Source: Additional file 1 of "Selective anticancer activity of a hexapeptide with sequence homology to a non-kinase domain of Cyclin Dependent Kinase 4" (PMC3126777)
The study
The authors make small synthetic peptides containing PRGPRP, a six-amino-acid sequence from an outer loop of the cell cycle protein Cdk4, add them to cultured human cancer cells and non-cancerous cells, and examine what they do to both. THR53 is a cyclic version that joins this sequence to an amphiphilic stretch intended to improve uptake into cells.

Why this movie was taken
It is the treated half of a pair; a companion movie shows the same cell line without peptide. H460 human non-small cell lung cancer cells are grown in Ham's F12 medium + 10% FCS with 200 µM THR53. Single panel, greyscale transmitted light (it looks like phase contrast; the paper does not say), with no fluorescent marker mentioned. Magnification ×40, one frame every 20 min, shown at 7 frames per second. The printed clock runs from 30 to 95 hr, probably counted from addition of the peptide. No scale bar.

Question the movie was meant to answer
How do the shape, division and fate of H460 cells change, if at all, over time in THR53?

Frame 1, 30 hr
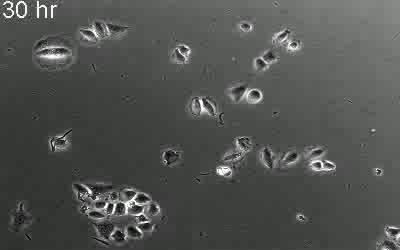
H460 cells are epithelial lung cancer cells that attach, spread and grow as small islands, so each cluster is probably largely one family of dividing cells. In a normal cycle, Cdk4 with cyclin D phosphorylates Rb in G1 and lets the cell commit to DNA replication; the cell later rounds up, divides and respreads. H460 is known from other work to lack p16, Cdk4's natural inhibitor, which loosens this checkpoint. The loop copied in THR53 lies outside Cdk4's kinase region and is not part of its known partner contacts; its discoverer reports that THR53 lowers ATP and causes necrosis in cancer cells (PMC10432422). A simple block of cyclin D or p16 binding is therefore unlikely. The movie tests whether cells go on dividing, stop, or die.

At 30 hr the population is sparse but largely attached and mixed in state. The largest island still has closely packed, polygonal cells, and doublets elsewhere look like sister cells that have stayed together. A smooth, bright-rimmed sphere beside a spread cell has pulled in its adhesions, either for mitosis or because it is detaching; one frame cannot decide. Several cells look granular or ragged, and a few small, bright bodies are probably dead cells or remnants, suggesting some stress already. One isolated cell is very broad and flat around a thick centre. Without the untreated companion, none of this can yet be assigned to THR53.

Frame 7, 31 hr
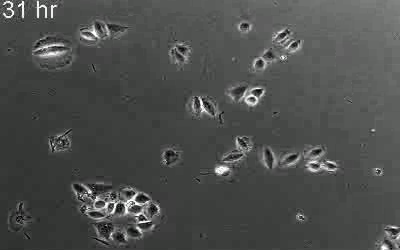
H460 cells can still complete division in THR53. The smooth sphere left undecided at 30 hr was a mitotic cell: it stays round, becomes bright and elongated, and by the next frame is two daughters. A contractile actomyosin ring presumably drove this fast cleavage. One daughter is already angular as it re-forms adhesions, while its sister stays rounded. The close pair at the end of the right-hand row has separated and begun to flatten, as sisters do after an earlier division. The small round cell near the upper right has also elongated, so it was respreading rather than dying.

Mitosis usually follows the Cdk4-controlled G1 decision by many hours. If the clock starts at peptide addition, this cell probably made that decision with THR53 present, which argues against a complete early G1 block, though not a partial or slow one.

The very bright, clumped cell below the central group has neither divided nor respread, so it is probably dying. The large island is little changed.

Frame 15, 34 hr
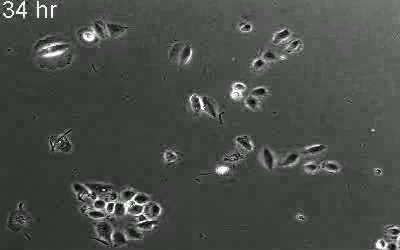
Division and death are now happening side by side in THR53. The spread neighbour of the recently born daughters pulls in its adhesions, becomes a smooth sphere and is two bright bodies by 34 hr, all within about an hour, which fits mitotic rounding and cleavage. The daughter that was still round at 31 hr has flattened, so that earlier division yielded two attached cells.

The spindle-shaped cell above the very bright, clumped body meets the opposite fate. It looks intact until about 33 hr, then within one or two frames becomes a flat, granular remnant without first rounding or visibly blebbing. Such abrupt loss of refractility suggests membrane rupture more than classical apoptosis. The peptide's amphiphilic stretch could damage membranes, but one lysis cannot show that.

The isolated granular cell shrinks, probably losing adhesion. The end cell of the upper-left chain has rounded and brightened without dividing, so mitosis and detachment both remain possible.

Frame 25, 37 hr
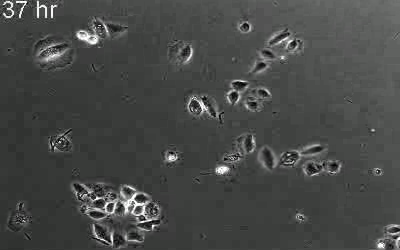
Another H460 cell has completed division in THR53: the rounded end cell of the upper-left chain was in mitosis, not detaching. Already round at about 32 hr, it stays round for about five hours, then splits into two bright bodies between the last two frames. The preceding division took about an hour, so this cell was probably held much longer before anaphase, perhaps by the spindle checkpoint, although one slow mitosis proves no peptide effect. The daughters born by 34 hr flatten and become angular by about 36 hr, so they still rebuild adhesions normally.

Other cells deteriorate without dividing. In the right-hand row, the middle cell and the lower pair turn coarse and granular from about 35–36 hr, while a cell at the edge of the large island and one of the central doublet also become granular. This could mean vacuoles, organelle swelling or early membrane damage, and is not yet death. The isolated granular cell contracts further and brightens, strengthening the case for lost adhesion and probable dying.

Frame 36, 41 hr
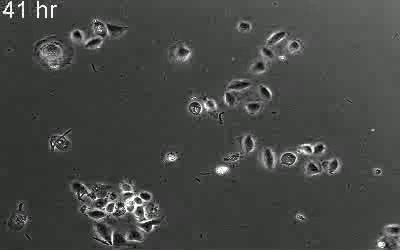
H460 cells keep dividing in THR53 while others die by a swelling, necrosis-like route. The elongated cell at the top of the right-hand row shortens and thickens by about 39–40 hr, then cleaves into two within the next hour, much faster than the slow mitosis in the upper-left chain. The daughters of that slow mitosis have now flattened and reattached. A cell at the top of the large island rounds brightly at 38 hr and leaves two smaller cells, and its neighbour becomes two at about 40 hr.

The very broad, flat cell loses its thick, refractile centre gradually from about 37 hr and is a thin, granular disc by 41 hr. This could be spreading or early damage; an equally broad cell in the untreated companion takes the same granular form, stays so for many hours and later divides, so the form alone does not mean death. In the central doublet and right-hand row, one granular cell each becomes a sharply outlined circle with coarse contents, probably swelling as ion and water control fails; the doublet partner shrinks and rounds. The lower right-hand pair looks less granular and remains attached, so granularity need not mean commitment to death.

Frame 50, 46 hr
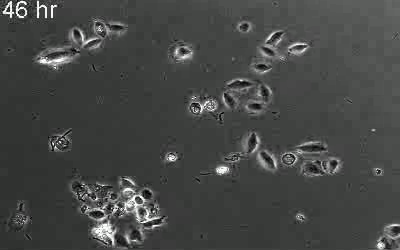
THR53-treated H460 cells now show how reversible their shape changes can be, and no new division is clearly completed. The very broad, flat cell draws in around 42–43 hr, becoming a thick spindle that persists to 46 hr; such lasting reorganisation implies a working cytoskeleton and argues against membrane failure. The rounded cell at the upper right also respreads.

The two bodies born at the top of the right-hand row sit side by side for about three hours, then become one long cell within a single frame at about 44 hr. Their furrow or bridge probably regressed, leaving a binucleate cell; overlap cannot be excluded. A neighbour to the left briefly contracts, looks two-lobed, then flattens as one cell, possibly a second failed cleavage.

Other cells worsen. The second cell of the central doublet becomes granular and round like its partner, and the upper-left edge of the large island turns granular. In the same island, a spread cell abruptly becomes a bright, clumped, irregular mass at 45–46 hr. Violent contraction on entering division and apoptotic blebbing can look alike at this stage. In the untreated companion, two adjoining cells pass through an equally bright, lobed mass and emerge as four cells, so division is at least as likely.

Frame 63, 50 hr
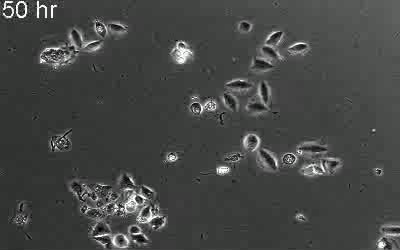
H460 cells are still entering division in THR53, and some violent shape changes prove survivable. The large island's bright, clumped mass opens within one frame into three or four smooth bodies, which settle by about 48 hr as at least two angular, attached cells. The large contracted cell therefore probably divided, perhaps into more than two lobes that partly rejoined, though overlap hides the parentage. Beside it, another cell brightens at 48 hr and two smaller cells follow, probably daughters, and a third at the island's lower edge is a smooth sphere by 50 hr. The upper cell of the lower central pair shortens from about 48 hr and is also a smooth sphere by 50 hr, consistent with mitotic entry. In the right-hand row, a flat cell abruptly becomes bright and two-lobed, so cleavage is possible there.

The thick spindle beside the upper-left chain instead turns coarse and granular from about 47 hr, probably failing after its temporary recovery. The isolated cell between the upper groups first flattens into a disc, then contracts into bright lobes by 50 hr. That could be apoptotic blebbing or an abnormal, multipolar mitosis; the island's recovery cautions against calling it death.

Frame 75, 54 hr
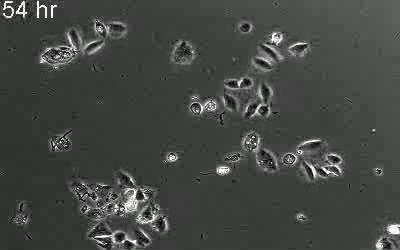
H460 cells are dividing in a burst despite THR53, but cleavage does not always yield two viable daughters. In the four-cell group below the upper-right chain, one cell cleaves at 51 hr and another at 53 hr, each leaving two attached cells. The first was born at 31 hr and the second at 34 hr, so their cycles took about 21 and 19 hours and G1 is not blocked in them. The large island's sphere cleaves at about 50–51 hr, the two-lobed cell in the right-hand row did divide, and its neighbour rounds and divides by 53 hr.

The isolated lobed cell survives: its three or so bright lobes draw back together, and it respreads from 52 hr as one broad cell, probably after failed cytokinesis and possibly multinucleate. The sphere in the lower central pair becomes two bright bodies by 51 hr, which are unequal at 52 hr and replaced by one granular, vacuole-like disc by 53 hr. This suggests furrow regression followed by swelling; its neighbour then turns granular too.

The top cell of the upper-right chain abruptly contracts and appears to bleb at 53 hr, then shrinks, so apoptosis is possible, though abnormal mitosis remains open.

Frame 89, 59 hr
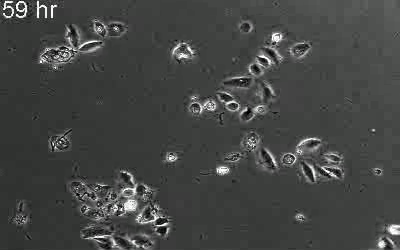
H460 cells keep cycling in THR53, but cytokinesis and daughter survival are unreliable. The lower cell of the upper-right chain contracts brightly at 56 hr and is soon two attached cells. The left cell of the group below divides by 57 hr; born at 34 hr, it took about 22–23 hours, against about 19 for its sister. The curved right-hand cell, born at 31 hr, has still not divided after about 28 hours, so sisters and cousins are drifting apart. A cell at the large island's lower right edge rounds and divides at 57–58 hr.

The upper pair of that group becomes one long cell at 56 hr and stays so. Its bridge may have failed before abscission, leaving a binucleate cell, though overlap is possible. In the lower pair, one cell shrinks around a bright core, probably dying, so neither of the group's two earlier divisions is left with two healthy daughters.

The isolated broad cell contracts again at 56 hr and stays contracted, fitting a second, prolonged mitosis or failing adhesion. The blebbed chain cell stays small and compact, strengthening the case for death, whereas the granular lower central neighbour becomes a smoother spindle, suggesting recovery.

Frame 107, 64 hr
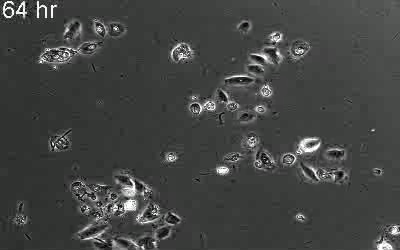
H460 cells are now losing more cells than they visibly gain in THR53, with several recently active cells failing. Below the upper-right chain, the curved right-hand cell turns ragged at 60 hr, contracts to a bright, knobbly sphere by about 62 hr, then shrinks and dims without dividing. This fits blebbing death, probably apoptosis, though recoveries seen earlier keep that provisional. One daughter of the 57 hr division turns granular by 61 hr, whereas the island's 57–58 hr daughters spread and separate.

In the chain, a cell splits into two bright bodies at 61 hr, but they become hard to distinguish again by 64 hr, so furrow regression or overlap is possible.

The lower central spindle's recovery was temporary: from 62 hr it bulges and turns coarse. A right-hand-row cell and an upper-left-chain spindle also turn granular, suggesting vacuolation or swelling. Another right-hand-row cell shortens and brightens by 64 hr, possibly entering mitosis.

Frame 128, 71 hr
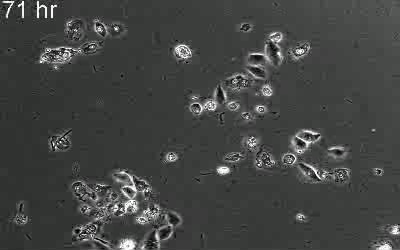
H460 cells still complete mitosis in THR53, but degeneration now clearly outpaces division. The brightened right-hand-row cell was indeed entering mitosis: it becomes an irregular, lobed mass by 66 hr and two cells by 67 hr, which flatten and remain distinct to 71 hr. A bright cell in the large island also respreads, while another at its lower edge rounds brightly at 70–71 hr, so mitosis or detachment is possible.

Elsewhere, smooth, attached cells fail abruptly. The long cell below the upper-right chain, probably the suspected binucleate one, is intact at 69 hr and coarse and lumpy by 70 hr; the island's lower-left spindle changes similarly. Such speed suggests loss of ion and volume control, with vacuolation or membrane damage. An upper-left cell and one at the end of the right-hand row become granular discs by 68 hr, whereas two small flat cells shrink into granular remnants. A granular island cell contracts into bright clumps, possibly apoptosis. These different endings suggest more than one death route, and cell-cycle arrest alone would not explain them.

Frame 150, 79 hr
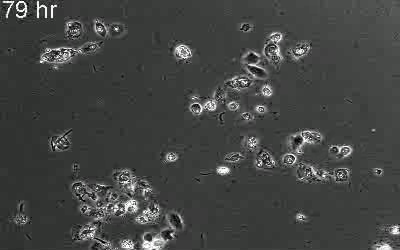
H460 cells in THR53 now fail one after another, with no clearly successful division. Smooth, attached cells survive for hours, then collapse within a frame or two: the diagonal cell of the right-hand row and the upper cell of the pair above it turn coarse at about 73–75 hr, and the large upper-right-chain cell becomes a round, vacuole-like body by 76 hr. The spindle below that chain instead fades to a faint granular remnant at 75–76 hr, suggesting membrane rupture. Failure at different times points to a cell-by-cell threshold, perhaps of membrane damage or lost volume control.

Mitosis can still be attempted. The isolated right-hand-row cell rounds at 76 hr, is brightly two-lobed at 77 hr and leaves two rounded bodies by 79 hr, one coarse inside; it probably cleaved, but neither has respread. The island's bright sphere becomes a granular ball by about 76 hr without visible cleavage, so it probably died rounded. Of the three smooth cells at the island's lower right, the upper stays spread, the middle shrinks to a compact, dark form, and the lowest draws up at 78 hr and contracts into bright lobes, one already a separate dark body by 79 hr; this looks more like division than blebbing. Long-granular cells barely move, so most are probably dead.

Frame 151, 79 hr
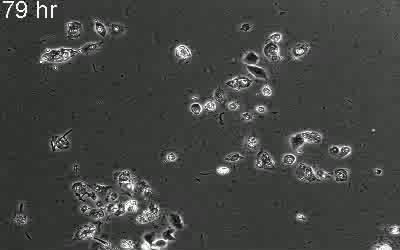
Only about 20 minutes separate these views, and most H460 cells hold their state, as expected when many have probably already died. The clearest change is at the large island's lower right edge. The contracted, bright mass opens into a smooth, lens-shaped cell, separate from the smooth, dark body already beside it, with a bright remnant lying below that body. One spread cell has thus become two or three bodies in under an hour, which needs a working cytoskeleton and furrow and makes late division, perhaps an uneven or multipolar one, much likelier than apoptotic blebbing. Lasting daughters are not yet established.

The two bodies of the isolated right-hand-row cell stay rounded and pressed together, and neither respreads. Their cleavage may be incomplete, or they may be failing after it.

The few smooth cells, two below the upper-right chain and one in the right-hand row, remain attached beside coarse neighbours. Such close neighbours in the same medium differ in fate, which again suggests cell-to-cell differences in peptide uptake, cycle stage or damage tolerance, though the movie cannot say which.

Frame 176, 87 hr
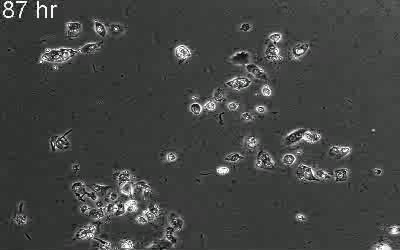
H460 cells in THR53 are losing their last smooth, attached members, and no lasting pair of daughters forms. At the large island's lower right edge, the bodies born at 79 hr stay apart for about two hours, the left two apparently rejoining; that side then turns coarse at 81–82 hr, while the lens-shaped cell flattens along the edge and is still fairly smooth at 87 hr. The compact cell above them turns coarse from about 84 hr. The uppermost turns granular at about 82 hr, smooths again, then coarsens for good at about 86 hr. The diagonal cell below the upper-right chain also fails at about 86 hr, and the smooth right-hand-row cell stretches into a spindle, then becomes granular by 87 hr. These staggered failures after hours of intact shape again fit a cell-by-cell threshold in volume control or membrane integrity.

The two rounded bodies of the isolated right-hand-row cell merge into one lumpy mass by 82 hr, so cytokinesis probably failed, although collapse of two touching daughters is possible. A bright cell in the upper island contracts until 82 hr, respreads, then looks rounded and hollow at 87 hr, perhaps swelling. The chain's vacuole-like body collapses into a granular clump by 82 hr. Of the two cells below that chain, only the upper stays smooth, flattening further.

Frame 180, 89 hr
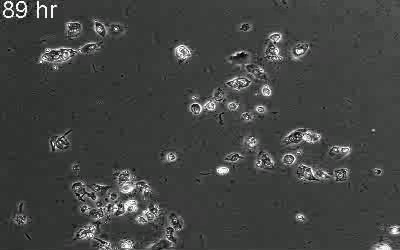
Most H460 cells in THR53 hold fixed, granular shapes over this interval, which fits a population that is largely dead but still stuck to the dish. Only a few cells still change shape, and none divides.

The upper of the two smooth cells below the upper-right chain keeps its interior largely smooth and draws out into a longer, thinner form. It is probably still remodelling its adhesions, so it remains the clearest survivor. In the upper island, the rounded, hollow-looking cell closes into a compact bright mass by 89 hr. Renewed contraction argues against the simple swelling I suggested. Late mitosis, detachment or apoptotic contraction all remain possible, since no cleavage is visible.

The right-hand-row spindle becomes coarser inside while its outline extends slightly at one end. That edge movement may be residual motility or passive swelling, so granularity marks failing control here but does not fix the moment of death.

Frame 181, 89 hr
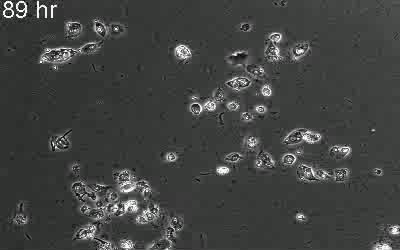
Most H460 cells in THR53 again hold still over about 20 minutes, as expected if they are largely dead but still attached. The cell at the lower edge of the large island keeps its place and spread outline. It looks more speckled, but the movie's compression redraws the whole field at this frame, so that texture alone cannot be read as failing volume control.

The clearest survivor, below the upper-right chain, keeps a largely smooth interior, and its outline is no more ragged than an hour earlier, so it is neither clearly retracting nor failing. The right-hand-row spindle draws in its extended tip slightly, so its earlier extension did not become sustained spreading; weak motility or passive recoil could explain this.

In the upper island, the compact bright cell opens into a lens shape without visible cleavage. That change is too large to be redrawing alone. Its changing form suggests it is still alive, but does not distinguish failed mitosis from contraction before death.

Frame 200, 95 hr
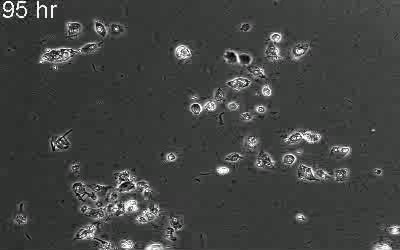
Almost the whole H460 population in THR53 now keeps fixed, granular shapes, so most cells are probably dead, and the few still active are failing or changing state. The clearest survivor, below the upper-right chain, stays smooth until about 92 hr, then becomes two rounded, dark-centred bodies by 93 hr. A late division could do this. However, newly cleaved cells are usually bright, and these neither respread nor stay smooth, one having coarse contents by 95 hr, so swelling into large blebs or vacuoles is at least as likely.

The lens-shaped upper-island cell flattens from about 91 hr as one angular cell, fitting mitotic exit without cytokinesis or recovery from contraction, then looks rougher. The island's lower-edge cell, smooth and spread until about 90 hr, contracts within one frame into a bright mass that stays rounded to the end; late mitotic rounding and death after contraction both remain possible. The right-hand-row spindle shrinks and coarsens, probably dying.

Over the movie, division continues before widespread loss, which argues against simple G1 arrest. In the untreated companion over the same clock, H460 cells grow into smooth, crowded sheets without comparable loss, so THR53 is the likely cause here, though one pair of fields shows association only.

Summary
H460 cells attach, spread, round up for mitosis and respread, and these shape changes report adhesion, cytoskeletal and volume control. Known biology places Cdk4 in the G1 decision to replicate DNA, where Rb is phosphorylated. In 200 µM THR53, cells were sparse but mostly attached at 30 hr, with some already granular. Divisions followed at 31, 34, 37 and 38–41 hr and again in a burst at 46–58 hr; three cells followed from birth took about 19, 21 and 22–23 hours to divide again, while a fourth never did. One mitosis lasted about five hours, against about one for others. Some apparent cleavages later looked like single cells, suggesting failed cytokinesis. Cells were dying or degenerating alongside these divisions from about 34 hr, and loss outpaced division from about 60 hr. The last division to leave two attached daughters was at 66–67 hr; cleavages at 77–79 hr left none that lasted as a pair. Smooth cells then turned coarse one by one, often within a frame or two, and some contracted or shrank. By 95 hr almost all were granular and fixed in shape but still attached, so most were probably dead. Granularity alone does not prove death, because a few granular cells later moved or partly recovered.

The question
With its companion, the movie answers this largely. It shows clearly that H460 cells in THR53 change from smooth, spread cells to granular, shrunken or rounded ones, and that many divide before failing. The 30 and 41 hr frames show attached, dividing cells; at 59 hr new daughters sit beside failing cells; at 79 hr few smooth cells remain, and at 95 hr almost none. Cells cover roughly 19% of the field at 30 hr and stop near 25% from about 65–70 hr, whereas untreated cells rise from about 13% to 61% over the same clock and stay smooth and crowded. Division this late argues against a complete, early G1 arrest. Slower cycling is possible: one untreated colony divided twice about 18 hours apart, but these are too few cells to compare. The contrast makes THR53 the likely cause of the loss, though one field each is association only. The movie cannot identify the death route without markers; separate work by the peptide's discoverer reports partial ATP loss and necrosis with THR53 (PMC10432422), which the swelling and abrupt coarsening would fit. It does not show the first 30 hours.

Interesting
First, several cleavages seemed to reverse (about 44, 53, 56, 64 and 82 hr), suggesting failed cytokinesis and binucleate cells. The cell that rejoined at 44 hr re-entered mitosis at 65 hr as a several-lobed mass, as a cell with doubled chromosomes and centrosomes might. Confidence is moderate, since overlap or collapse of touching cells could mimic this. Label nuclei and membranes live, and compare failure rates with untreated cells.

Second, smooth cells stayed intact for hours, then turned coarse within a frame or two, while close neighbours survived. This suggests a cell-by-cell threshold in membrane integrity, energy supply or volume control. The abruptness is well supported, the mechanism much less so. Film fluorescent THR53 with propidium iodide, an ATP sensor, a caspase reporter and a cell-cycle reporter, and include a peptide with PRGPRP scrambled but the amphiphilic stretch kept.

Third, some violent contractions were survivable: the island's bright mass opened as several attached cells by 50 hr, and an isolated three-lobed cell flattened as one cell from 52 hr. An equally bright, lobed mass in the untreated companion was two neighbours dividing together, so most of these are probably mitoses, some multipolar, rather than blebbing death. Survival is fairly certain, multipolarity is not. Image chromatin and spindle poles in both conditions.

